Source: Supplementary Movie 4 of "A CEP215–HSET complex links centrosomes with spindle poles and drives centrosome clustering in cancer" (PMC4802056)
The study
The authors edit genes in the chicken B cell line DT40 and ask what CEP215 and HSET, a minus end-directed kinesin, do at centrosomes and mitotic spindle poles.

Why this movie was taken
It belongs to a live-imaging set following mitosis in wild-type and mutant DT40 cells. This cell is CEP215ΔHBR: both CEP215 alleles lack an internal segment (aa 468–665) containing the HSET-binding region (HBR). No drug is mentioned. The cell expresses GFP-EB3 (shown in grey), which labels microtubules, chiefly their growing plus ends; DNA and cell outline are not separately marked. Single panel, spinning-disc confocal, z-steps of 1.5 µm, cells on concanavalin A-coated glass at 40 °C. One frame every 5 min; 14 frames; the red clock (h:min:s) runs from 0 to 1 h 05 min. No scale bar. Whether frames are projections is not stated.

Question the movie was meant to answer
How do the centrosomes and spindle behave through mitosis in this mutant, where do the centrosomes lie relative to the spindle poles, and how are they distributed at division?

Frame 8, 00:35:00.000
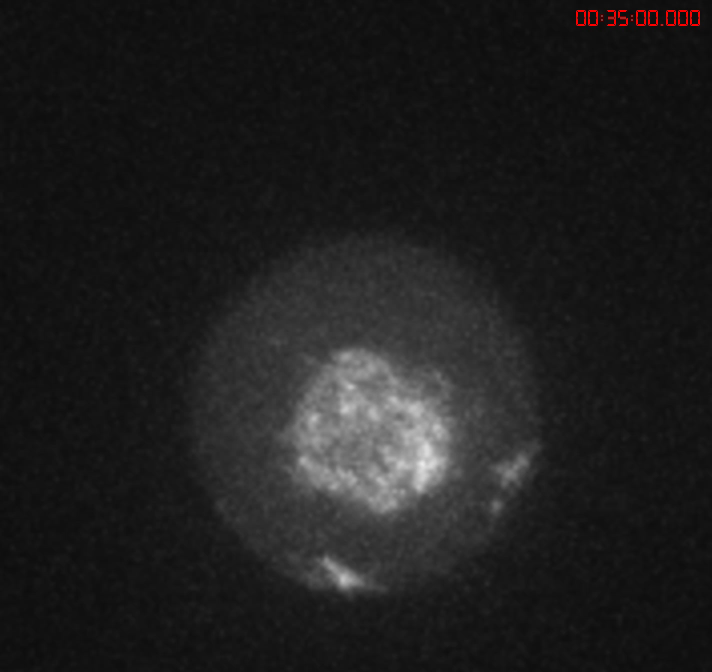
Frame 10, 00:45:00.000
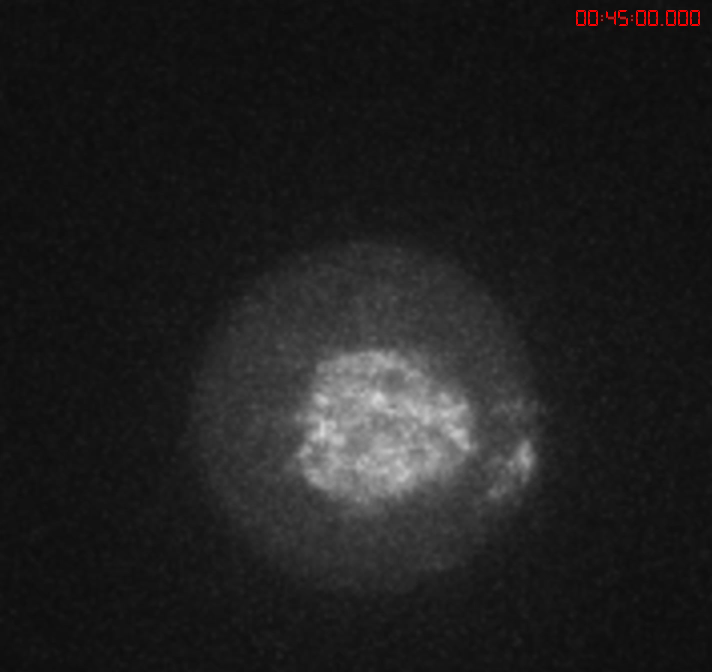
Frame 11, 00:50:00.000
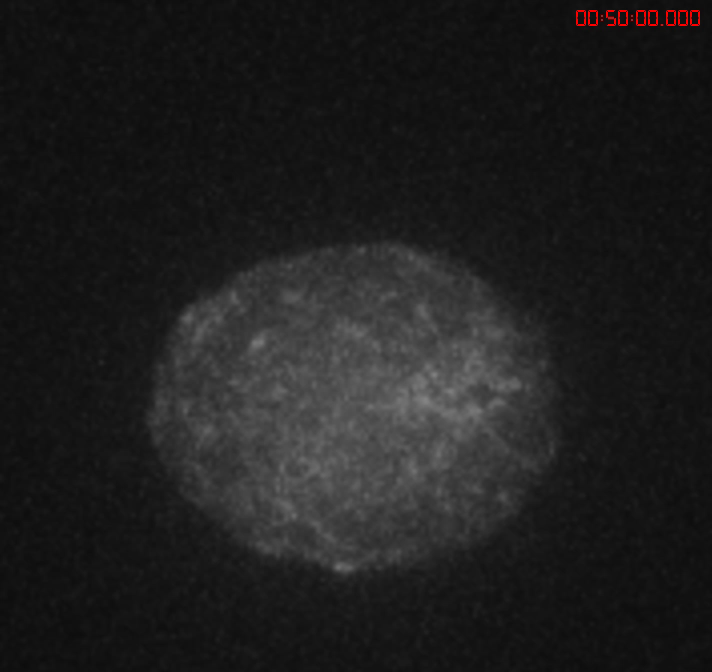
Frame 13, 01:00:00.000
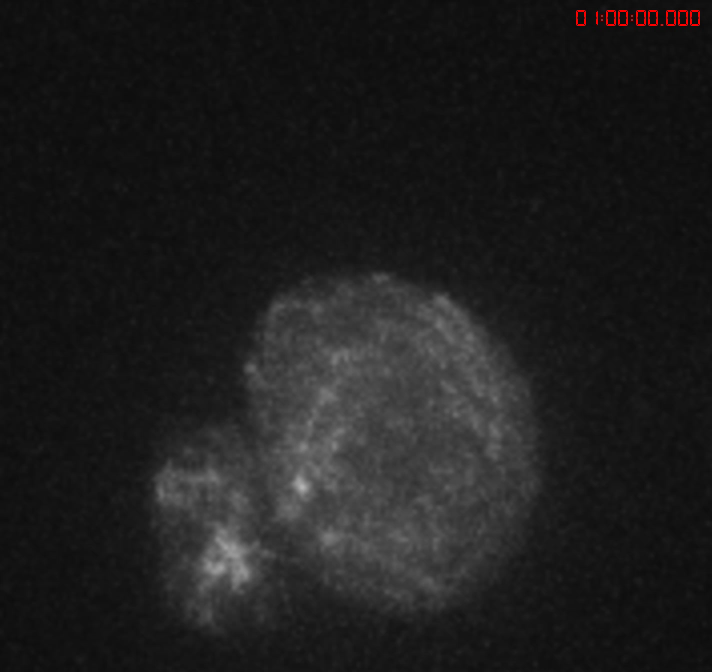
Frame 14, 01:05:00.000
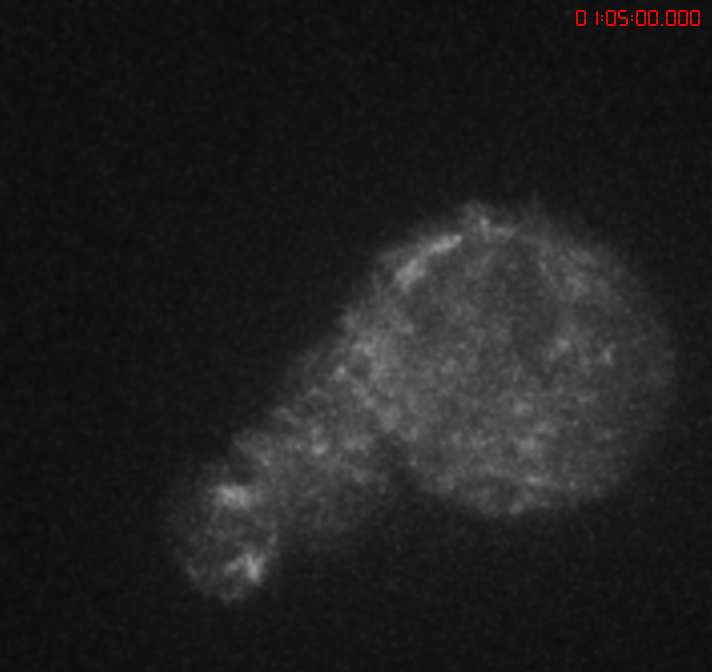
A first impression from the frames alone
The last traceable centrosome lay on the future larger-lobe side, which conflicts with both centrosomes ending in the smaller lobe. Seen: at 45 min the only distinct centrosomal aster sits at the cortex on one side. At 50 min the densest loose array is on that same side. At 55 min that side is the larger lobe, with an EB3-rich bar toward its far cortex, while the smaller lobe forms on the opposite side. Yet at 60-65 min the clearest aster-like foci are in the smaller lobe. Inference: either the cell or its contents turned by a large angle within 5-10 min, a centrosome crossed before the neck closed, or the final smaller-lobe foci are not both centrosomes. In the last case each daughter may have inherited one, with the large-lobe centrosome hidden in the bar at 55 min or the cortical bundle at 65 min. This weakens the notes' and summary's reading of unequal inheritance.

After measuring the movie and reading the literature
Centrosome trail lost just before lopsided division
In this one cell the last clearly visible free centrosome sits on the side that becomes the bigger daughter, yet two bright spots later appear in the smaller daughter; with five-minute gaps and a marker that is not specific for centrosomes, the movie cannot show which daughter received which centrosome.

What cannot be tested comes first: the file has no z-slices, no centriole or DNA marker, and nothing between 45 and 50 min. It is one cell, and which daughter inherits which centrosome stays open.

In chicken B cells lacking the HSET-binding part of CEP215, centrosomes can leave the spindle. The authors caption this movie 'complete detachment of centrosomes and abnormal centrosome segregation', without naming a daughter.

The described positions are there. Two detached foci lie on one half of the cell at 30-35 min. At 45 min the dominant cortical EB3 object is on the right (-15 deg, 14.3 SD), within a broad arc that could hold one or two centrosomes. At 50 min spindle signal has gone and the densest loose array is still on the right. At 55 min the right lobe has 71% of the area, the left 29%. At 60 min the brightest cluster is in the small lobe, and at 65 min two foci lie in its tip.

Could the cell have turned? Reaching the small lobe needs about 160 deg in 10 min. Earlier foci here moved at most about 45 deg per frame if paired by nearest angle, and the dividing axis turned only about 23 and then 4 deg. Against that, the wild-type spindle axis turned about 90 deg in one 5 min step. Turning is therefore not excluded.

Other measurements cut both ways. The bar at 55 min is not special. The most compact focus at 60 min is in the large lobe beside the cleft (13.3 SD), facing the small-lobe cluster, as in wild-type telophase. That fits one centrosome per daughter. The two tip foci at 65 min, with no aster in the large lobe, fit two in the smaller one.

Comparison movies: 2 of 5 keep a focus at each pole into anaphase (wild type and partial detachment); 3 of 5 give no clear track (movie 3 and two HSET knockouts). None of the five repeats this conflict.

The observation is confirmed; the interpretation is partly supported, as a fair warning about one cell and not evidence for a new process. My odds are 42% both in the small lobe, 33% one each, 25% other. The paper already claims abnormal segregation here but does not track or plot it. Centriole and DNA markers at 30 s intervals, with z-slices, would settle it.

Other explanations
1. Both centrosomes in the small lobe (42%).
- For: the authors' caption of abnormal segregation (they may have had z-stacks); two distinct foci in the tip at 65 min, 12.4 and 10.9 SD; fast turning is possible (WT).
- Against: right-side position at 45-50 min; the 13.3 SD focus in the large lobe at 60 min.

2. One centrosome per lobe (33%).
- For: that compact large-lobe focus beside the cleft faces the bright small-lobe cluster, like WT telophase with a focus on each side of the bridge (14.1 and 13.0 SD); right-side bar at 55 min.
- Against: two foci in the tip at 65 min and only a cortical bundle, no aster, in the large lobe.

3. Small-lobe foci are midzone remnants, cortical bundles or fragments in a bleb (part of the remaining 25%).
- For: EB3 marks all growing ends; movie 2 has bright midzone-side signal in both daughters besides the polar foci; three-part outline at 65 min.
- Against: their compactness.

4. Whole-cell or spindle turning, in plane or in z. In-plane: evidence both ways, see above. In z: not testable.

5. Both centrosomes already merged at 40-45 min.
- The 40 min object has net EB3 9.1e4, close to the two foci summed at 30 and 35 min (9.4e4 each), but includes a fibre to the spindle. At 45 min the sum is only 5.9e4, near one bright focus (6.4-6.7e4). Inconclusive.

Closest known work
- Nearest paper opened: PMC4802056 (the source). Same: this very cell, captioned as abnormal centrosome segregation after complete detachment. What is left as new: only a caution that the last tracked position and the late foci lie on opposite sides, so the daughter cannot be named. It is the only paper I opened.
- PMC10047693 (review of ASPM/Asp mitotic roles; search hit, a check, not opened). A lead only.
- PMC13159102 (HSET and CDK5RAP2 in centrosome clustering; search hit, a check, not opened). Same protein pair; clustering in cancer cells.
- PMC9289712 (CDK5RAP2 loss in erythroid enucleation; search hit, a check, not opened). Same gene, different question.
- Seven searches gave no title or opening describing a crossing of this kind; they cover open-access titles and abstracts only.

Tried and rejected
- Rejecting in-plane rotation from this cell's own focus speeds (at most about 45 deg per 5 min): not kept as an exclusion, because the WT axis turned about 90 deg in 5 min and nearest pairing hides fast turns.
- Counting centrosomes at 40-45 min by integrated extra-spindle EB3: ambiguous.
- Using the 55 min bar as the hidden centrosome: rejected as evidence, because equally strong foci exist in both lobes.
- Automatic lobe splitting failed at 60 min; a hand-drawn neck line was used.
- Positive control for the detector: polar foci found in WT anaphase (19.8 and 11.0 SD at the two ends) and in movie 2 (26.9 and 16.0 SD). In HSETKO movie 5 at 75 min the best foci are 10.7 and 7.9 SD and not clearly centrosomal. Absence of an aster in late frames is therefore weak evidence.
- Saturation, bleaching and duplicate frames: not the cause in the main movie.

